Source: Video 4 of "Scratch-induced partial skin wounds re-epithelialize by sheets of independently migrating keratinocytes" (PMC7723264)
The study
The authors make superficial scratch wounds with a needle in the back skin of living mice and use intravital microscopy under anaesthesia to follow individual keratinocytes during repair.

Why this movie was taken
It is part of the analysis of proliferation and migration around a scratch. It shows the basal layer of the epidermis in a Fucci2 mouse, whose nuclei carry a cell-cycle reporter: mCherry-hCdt1 (magenta) marks cells in G1, and mVenus-hGem (green) marks cells in S/G2. There is a single panel. Images were taken every 30 min, 16-24 h after wounding; the file has 16 frames, with no clock printed. Methods describe recordings as three-dimensional tile scans with 5 µm z-steps, corrected for drift. Scale bar 100 µm. Neither the wound nor any hair follicle is labelled in the frames, and the caption does not explain the grey-white signal.

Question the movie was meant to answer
Where are G1 and S/G2 cells relative to the wound, and how do cells in each state move over time?

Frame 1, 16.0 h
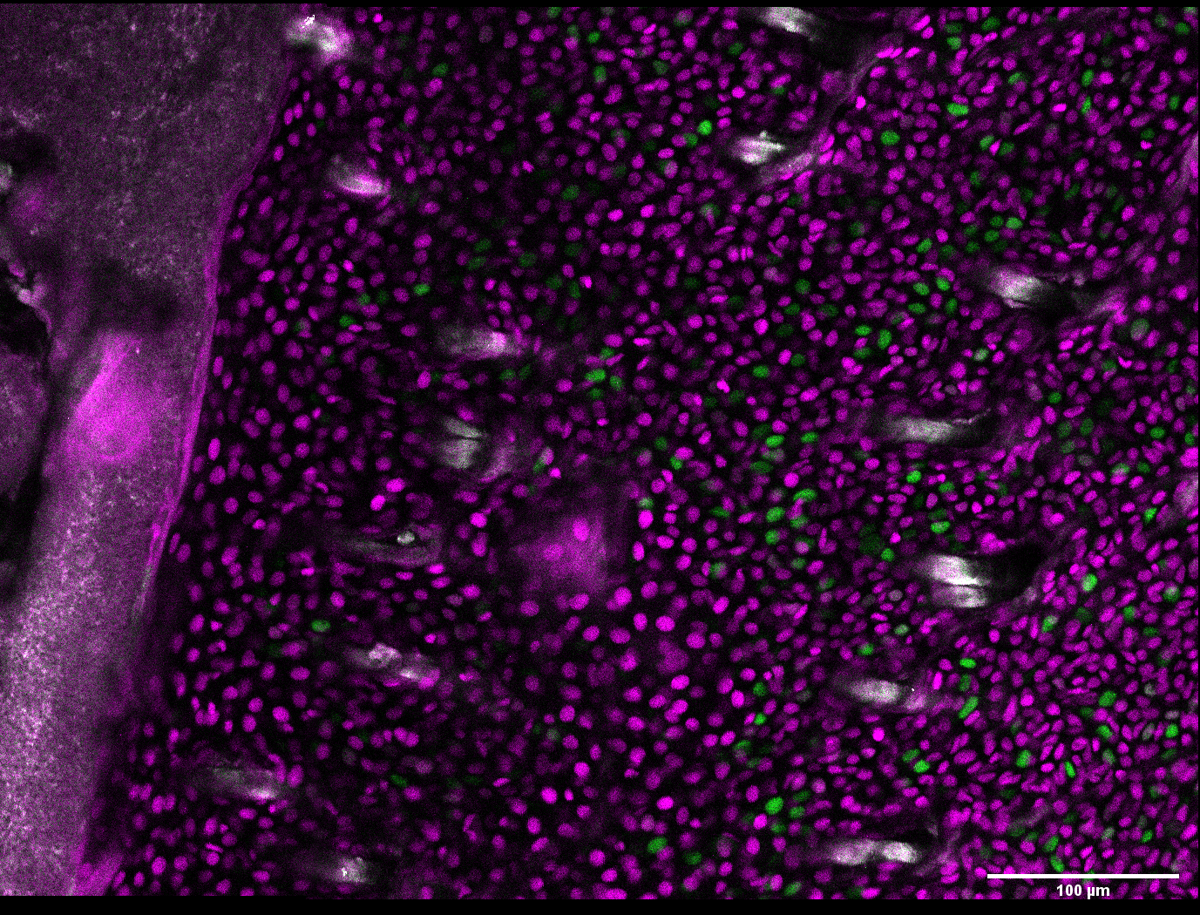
The basal layer is the epidermis's proliferative sheet. Its keratinocytes sit on the basement membrane, divide, and send daughters upward to renew the barrier. After a scratch, the same cells must also crawl in to cover the gap, and the experiment asks whether migration and proliferation are divided among cells by position. Fucci2 reads this through timed protein destruction: hCdt1 accumulates in G1 (and in resting cells) and is degraded as S phase begins, while hGem persists through S/G2 until APC/C removes it around mitotic exit.

At 16 h the sheet ends at a smooth border facing a nucleus-poor, diffusely glowing area, probably the wound bed or its crust, where the haze is likely autofluorescence rather than reporter. Cells are already zoned: nearly all nuclei in roughly the first 100 µm carry hCdt1, whereas hGem nuclei are scattered farther back, most of them more than about 150–200 µm away. Nuclei are also more widely spaced near the border than in the distant tissue, and several in the front rows lie elongated along it. This suggests spread or stretched cells at the front, though one frame cannot show movement. The grey-white streaks are probably hair shafts in their follicles, around which the sheet is continuous.

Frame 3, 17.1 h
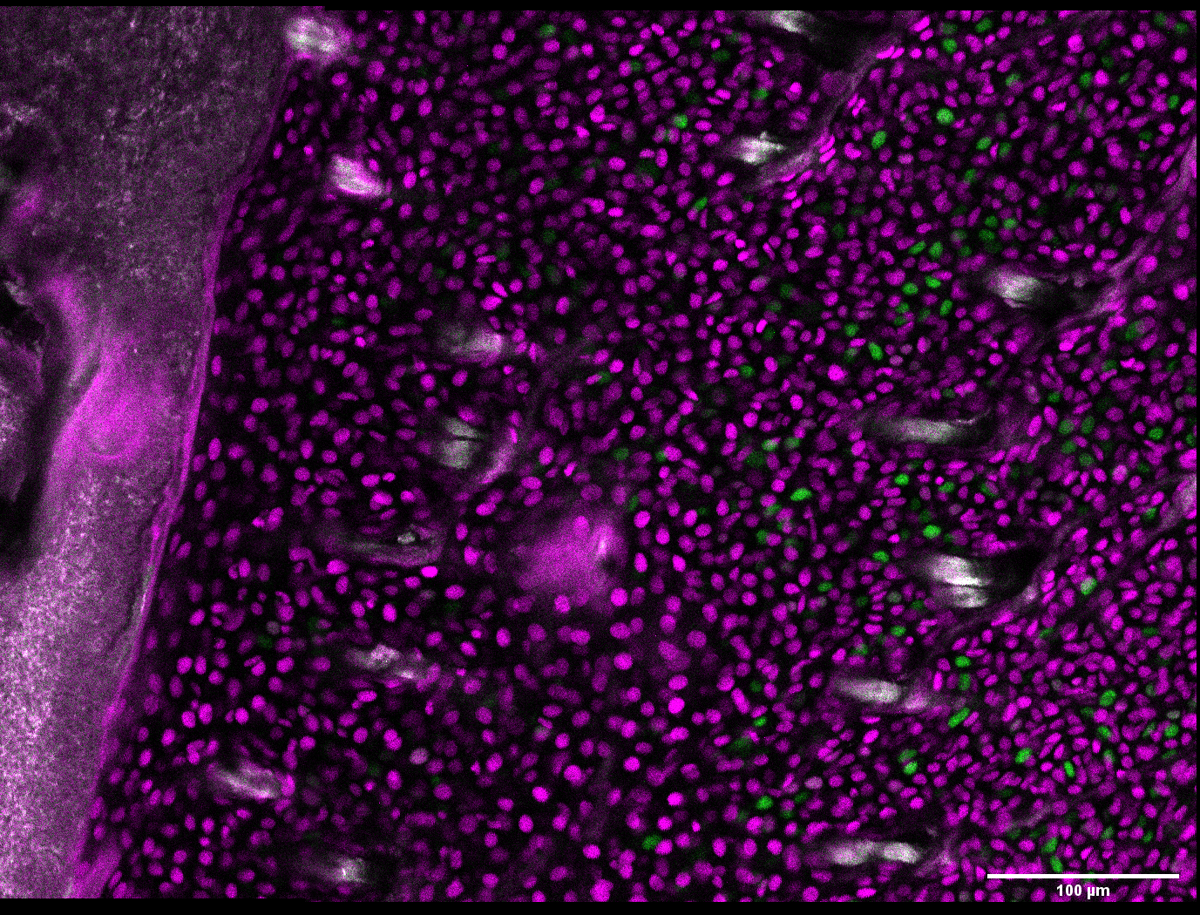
Keratinocytes are moving through the intact sheet toward the wound, and S/G2 cells are among the movers. Against hair shafts that hold position, one bright hGem nucleus, over 200 µm back, shifts woundward by about 13 µm in the hour, in two similar steps. Several hGem cells farther back shift about 3–6 µm, while some of the most distant barely move. Crawling, pulling by cells ahead, or both could do this, but the slower movement at depth would stretch the tissue between, fitting the wide nuclear spacing near the wound.

The border itself has not clearly advanced. hCdt1 nuclei now occupy a previously dim strip along one stretch of it, through migration or a change in focal depth.

The front remains almost entirely hCdt1-positive. Many hGem nuclei midway back have dimmed together, which is more likely a shifted plane than synchronous mitotic exit, so I would not read it as falling proliferation.

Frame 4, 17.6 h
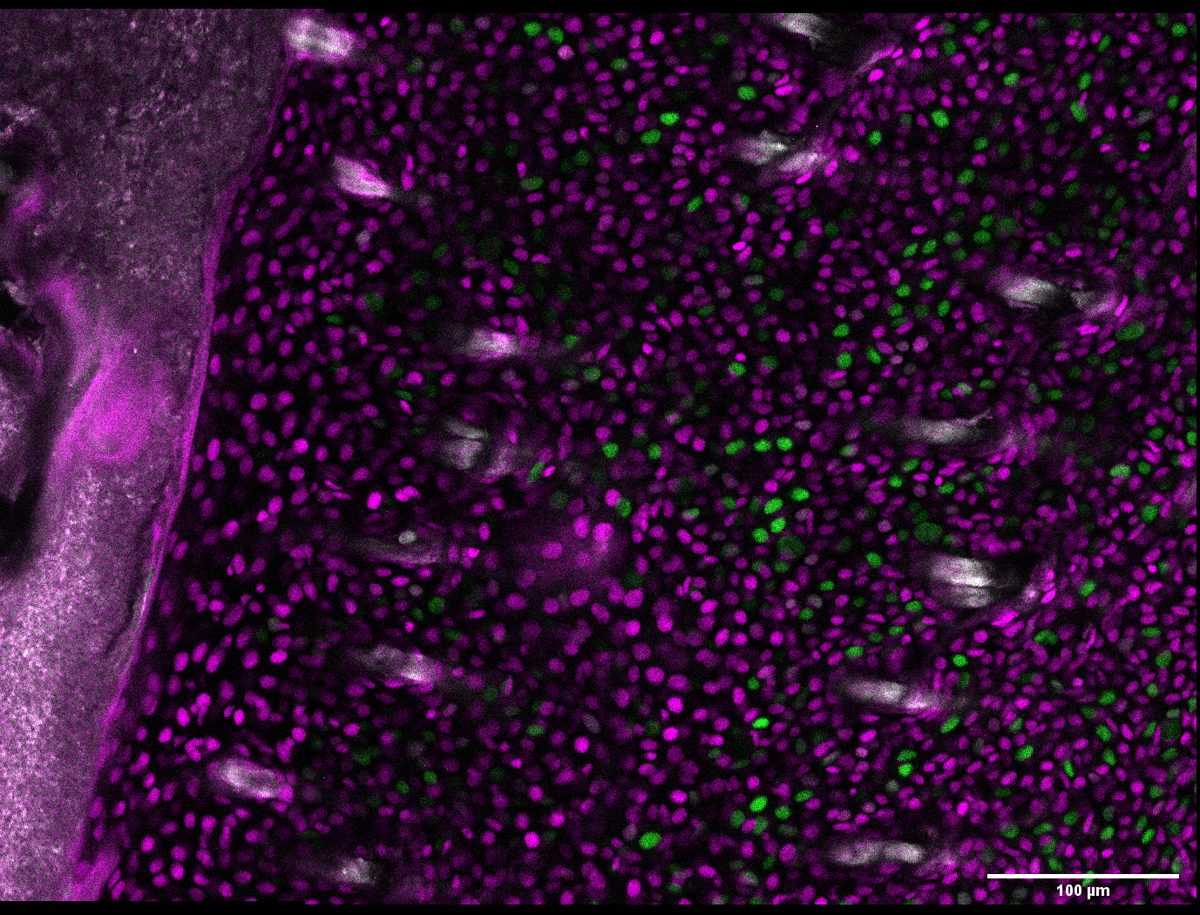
The S/G2 population midway back was still there all along: hGem nuclei reappear together across the field, many in places that looked dim at 17.1 h. Mass S-phase entry within 30 min is implausible. The slanted hair shafts are cut at slightly different points, hCdt1 dims and a hazy patch resolves into nuclei, so the plane has changed, probably to a more basal level where cycling cells reside. Nuclei near the wound are still sparser than distant ones in this plane, roughly 40–50 against 55–60 per 0.01 mm², so their spacing is not merely a suprabasal pattern and stretch remains plausible.

The proliferative zone also comes nearer the wound: faint hGem nuclei lie roughly 65–130 µm from the border, while the front rows remain almost purely hCdt1-positive.

Division is probably under way far back. Three hGem nuclei about 315–385 µm from the border, at least two of them bright and compact before, are now broad, dim and round, as expected when the nuclear envelope breaks down and hGem fills a rounding cell. Neighbouring nuclei stay compact, so focus alone is unlikely.

The tracked hGem cell continues woundward by about 6 µm, so being in S/G2 does not stop movement. Several others shift under 3 µm, and the border shows no clear advance.

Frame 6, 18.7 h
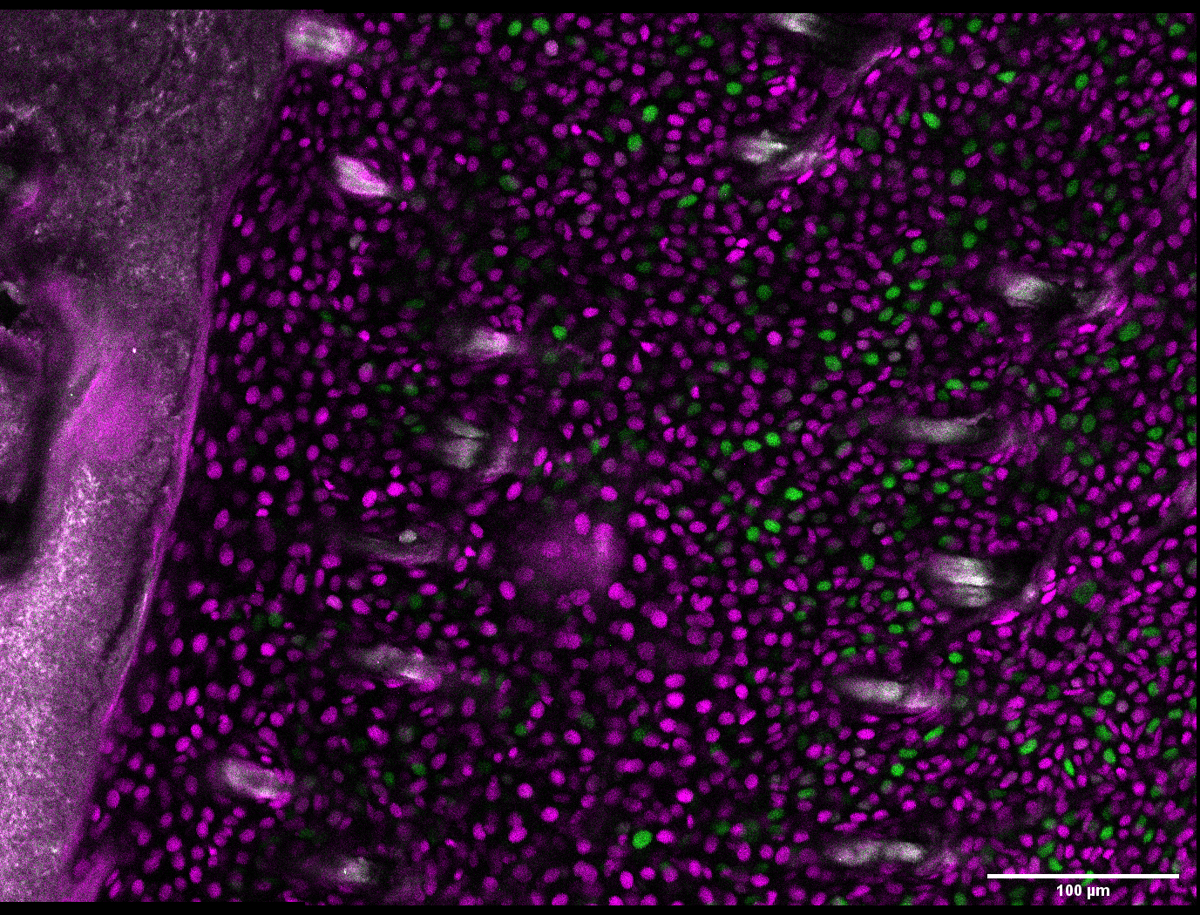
Woundward flow continues, graded with depth and shared by cells in S/G2. The tracked hGem cell, about 200 µm back, advances another 10 µm or so. A fainter hGem cell about 155 µm back covers a similar distance and others there move 6–7 µm, against 4–6 µm for several at roughly 290–350 µm and only 1–2 µm for some beyond that. Hair shafts stay put, so this is tissue moving past them.

The border barely shifts, though cells behind it keep coming. I suspect it marks the crust's edge more than the leading edge, with keratinocytes passing beneath it out of plane, as in other skin wounds; crowding behind it is the alternative.

The front rows keep hCdt1, consistent with G1 or a resting state, but farther back cells are entering S phase. Several nuclei about 320–370 µm back that carried mainly hCdt1 at 16 h now show hCdt1 falling and hGem rising together, while neighbours keep their signal. A shift of focus would not exchange one reporter for the other in single nuclei.

Mitosis probably continues too: about 305 µm back, an hGem nucleus that was compact at 18.1 h is now broad, dim and round. The three broad signals of 17.6 h have gone, as expected once hGem is destroyed at mitotic exit, although no daughters are visible.

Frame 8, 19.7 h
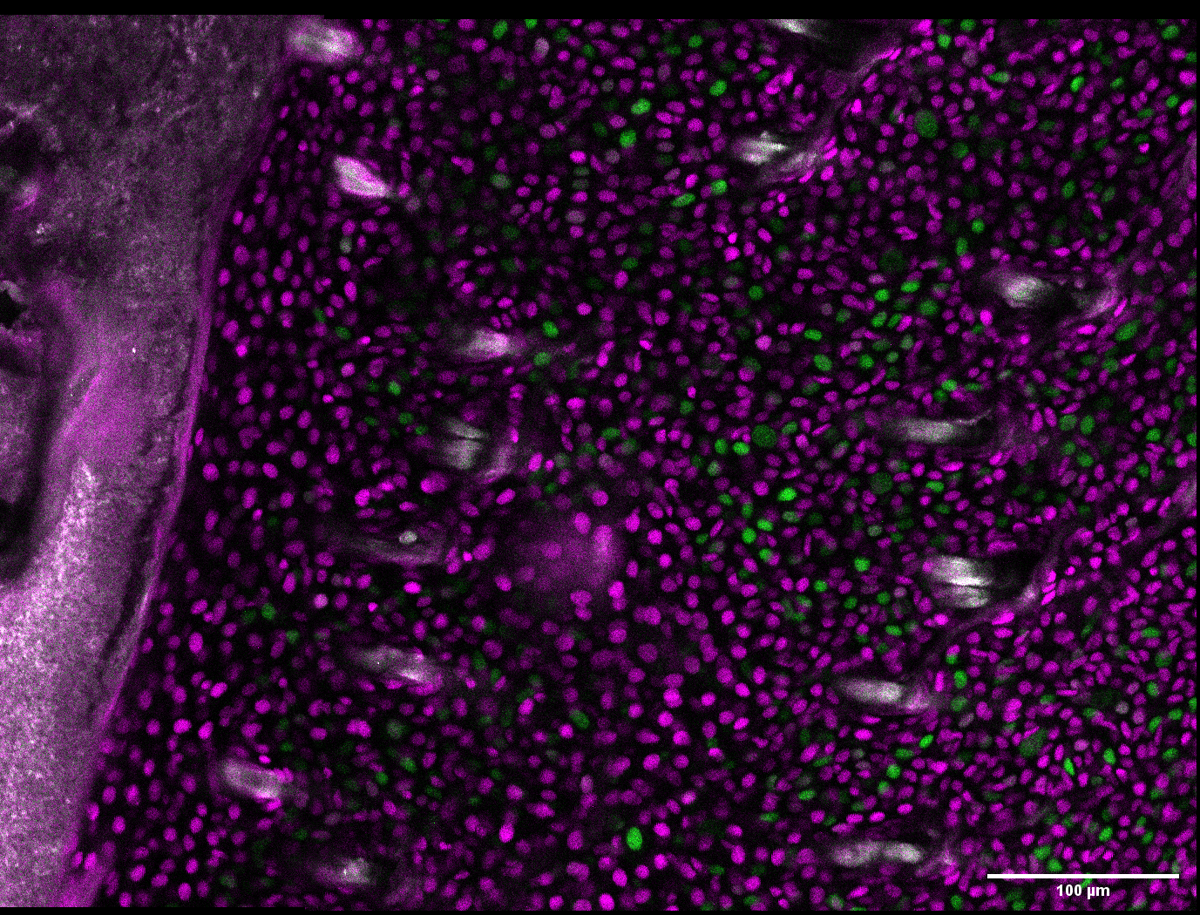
The sheet keeps flowing woundward, and cells in both cycle states move with it. Near the border, a few trackable hCdt1 nuclei advance about 3–6 µm past fixed hair shafts, though the very first row creeps by only about 1–2 µm. A pair of hGem nuclei roughly 60 µm back moves 3–4 µm. Farther back, at about 190–290 µm, hGem cells cover 4–8 µm, whereas several of the most distant move only 1–2 µm. Position therefore seems to govern speed more than cycle phase does. The border stays put, so nuclei are still approaching it.

The hGem pair near the front also brightens, perhaps as reporter accumulates in S phase, though small focal changes could contribute. Two neighbouring nuclei about 345 µm back that were hCdt1-positive at 16 h now carry mainly hGem, so cells complete the G1/S switch in place. The front rows remain hCdt1-positive.

Mitosis is now better supported. Four hGem nuclei about 295–360 µm back stay compact until 19.2 h, then become broad and dim by 19.7 h, as expected if their envelopes break down and release hGem into rounded cells. Two others at roughly 340–355 µm passed through the same stage at 19.2 h and have gone, as has the broad signal of 18.7 h. This is consistent with destruction at mitotic exit, although I cannot identify daughters.

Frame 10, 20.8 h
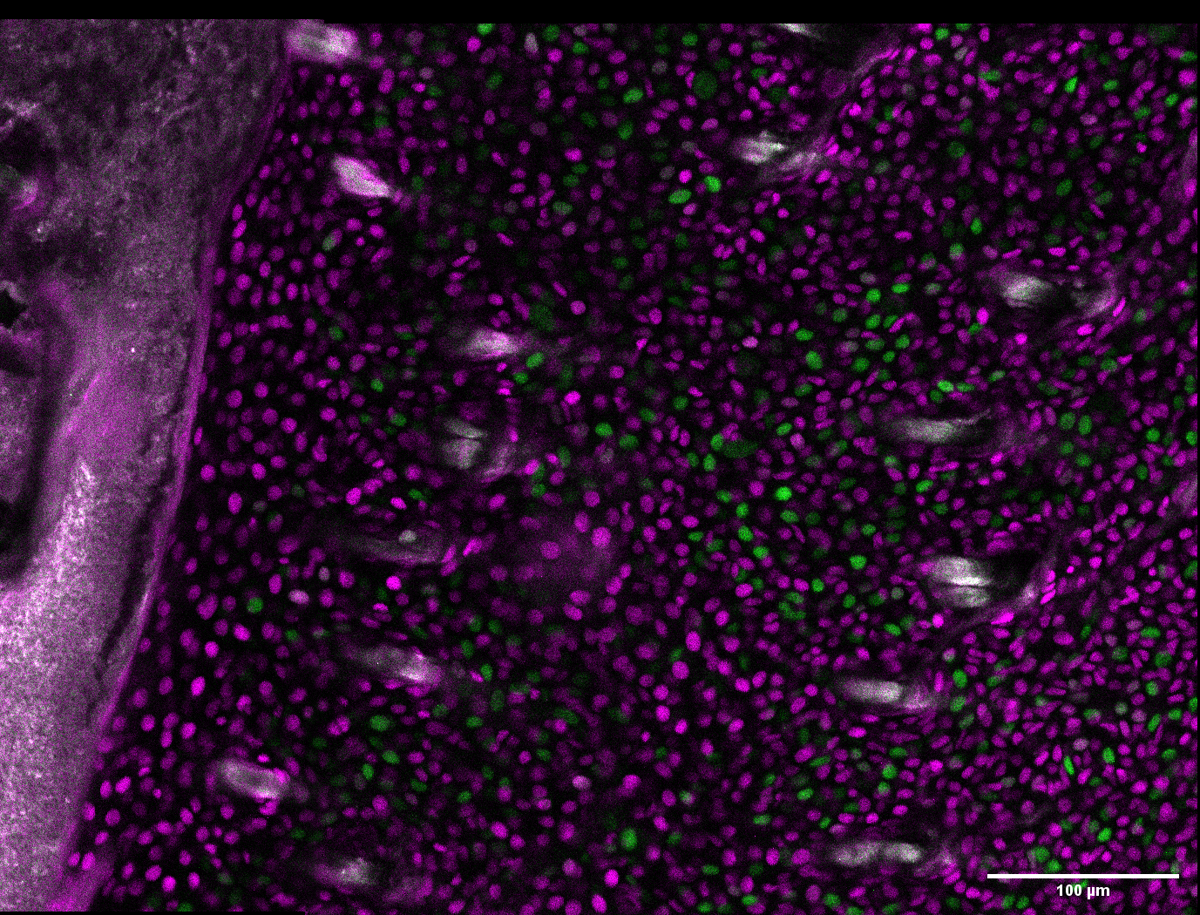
Cells in every cycle state continue to flow woundward, fastest in the zone about 60–130 µm behind the border. Over the hour, an hCdt1 nucleus there advances roughly 10 µm, a double-positive nucleus about 12 µm, and one of the hGem nuclei nearest the front about 7 µm. Two hGem nuclei 300 µm or more back move 2 µm or less. The front rows stay hCdt1-positive and the border is fixed.

Cells cross from G1 into S phase while they move. The double-positive nucleus carried almost only hCdt1 at 18.1 h and has gained hGem steadily since. About 165 µm back, a nucleus that was pale with both reporters at 19.7 h is now mainly hGem, and two neighbours are greatly enriched in it. Several nuclei farther back do the same, so part of the rise in hGem nuclei is real S-phase entry. The rest probably reflects a change of plane, because hCdt1 nuclei dim broadly and the hazy patch shrinks at the same moment.

Division probably occurs within this moving sheet too. About 180, 215 and 285 µm back, hGem nuclei are compact until 20.3 h, then broad and dim at 20.8 h, consistent with nuclear envelope breakdown. Two that broadened at 20.3 h, roughly 265 and 300 µm back, have already gone. No daughters are visible.

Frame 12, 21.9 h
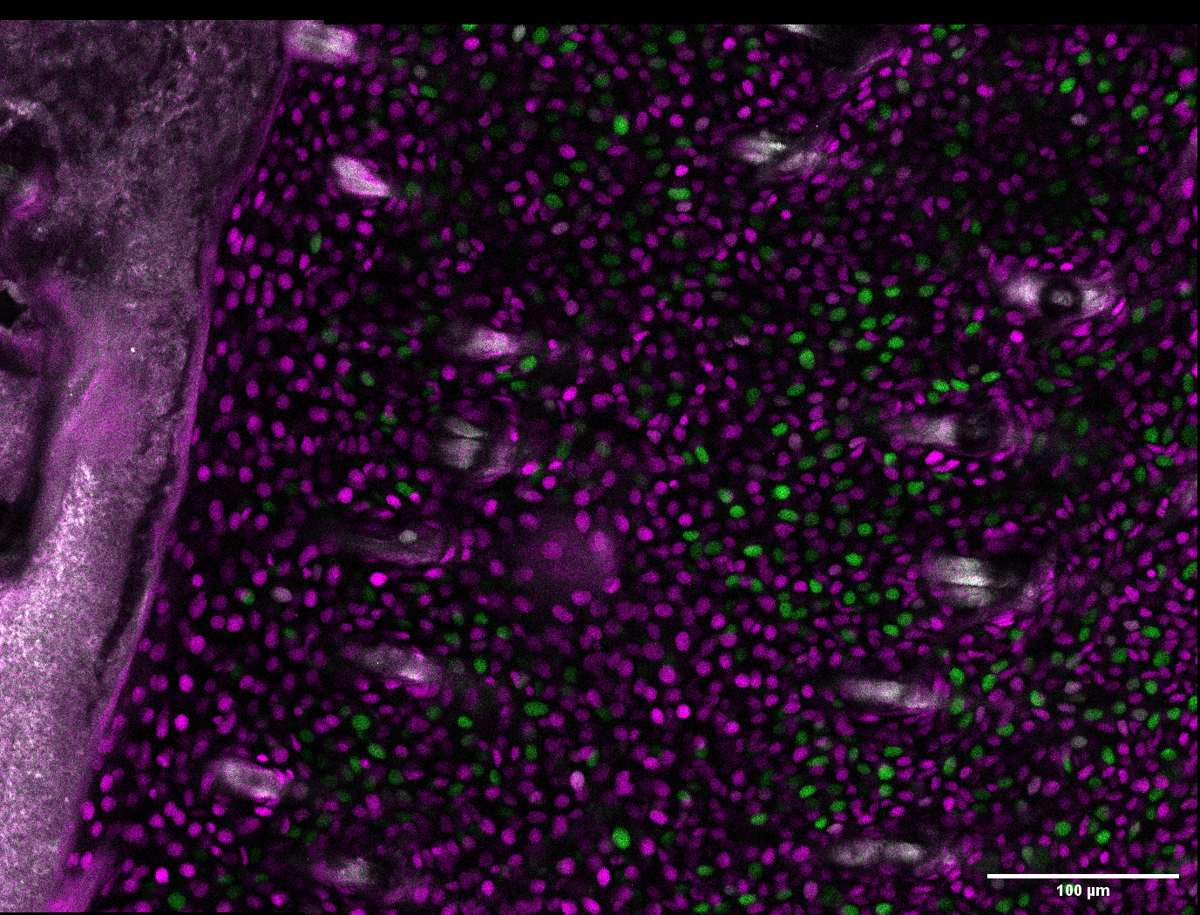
Keratinocytes keep streaming toward the wound, faster in the zone just behind the front than deep in the sheet, whichever reporter they carry. About 130 µm back, an hGem nucleus advances roughly 9–10 µm over the hour in two similar steps. Nearer the border, a bright hCdt1 nucleus and the double-positive nucleus each cover about 8 µm. Some 280 µm back, an hGem nucleus moves 4–5 µm, and a bright one slightly farther back stays almost still. The same phase at such different speeds strengthens the case that position matters more. The front rows remain hCdt1-positive behind a fixed border.

The double-positive cell is shifting slowly toward S phase: its hCdt1 has fallen by roughly a quarter over the hour while hGem is maintained or slightly higher. Focus may contribute to the fall, since hCdt1 is dim more widely, but loss of hCdt1 with hGem retained is what a G1/S transition would give.

Cells also probably pass through mitosis here. About 335 and 360 µm back, two hGem nuclei are compact at 20.8 h, broad and dim at 21.3 h, and gone by 21.9 h, as expected for envelope breakdown followed by hGem destruction. The broad signals noted at 20.8 h have also gone, but I cannot identify daughters.

Dimmer hCdt1 in the distant tissue probably reflects focus, since hair follicles there are cut at a different level.

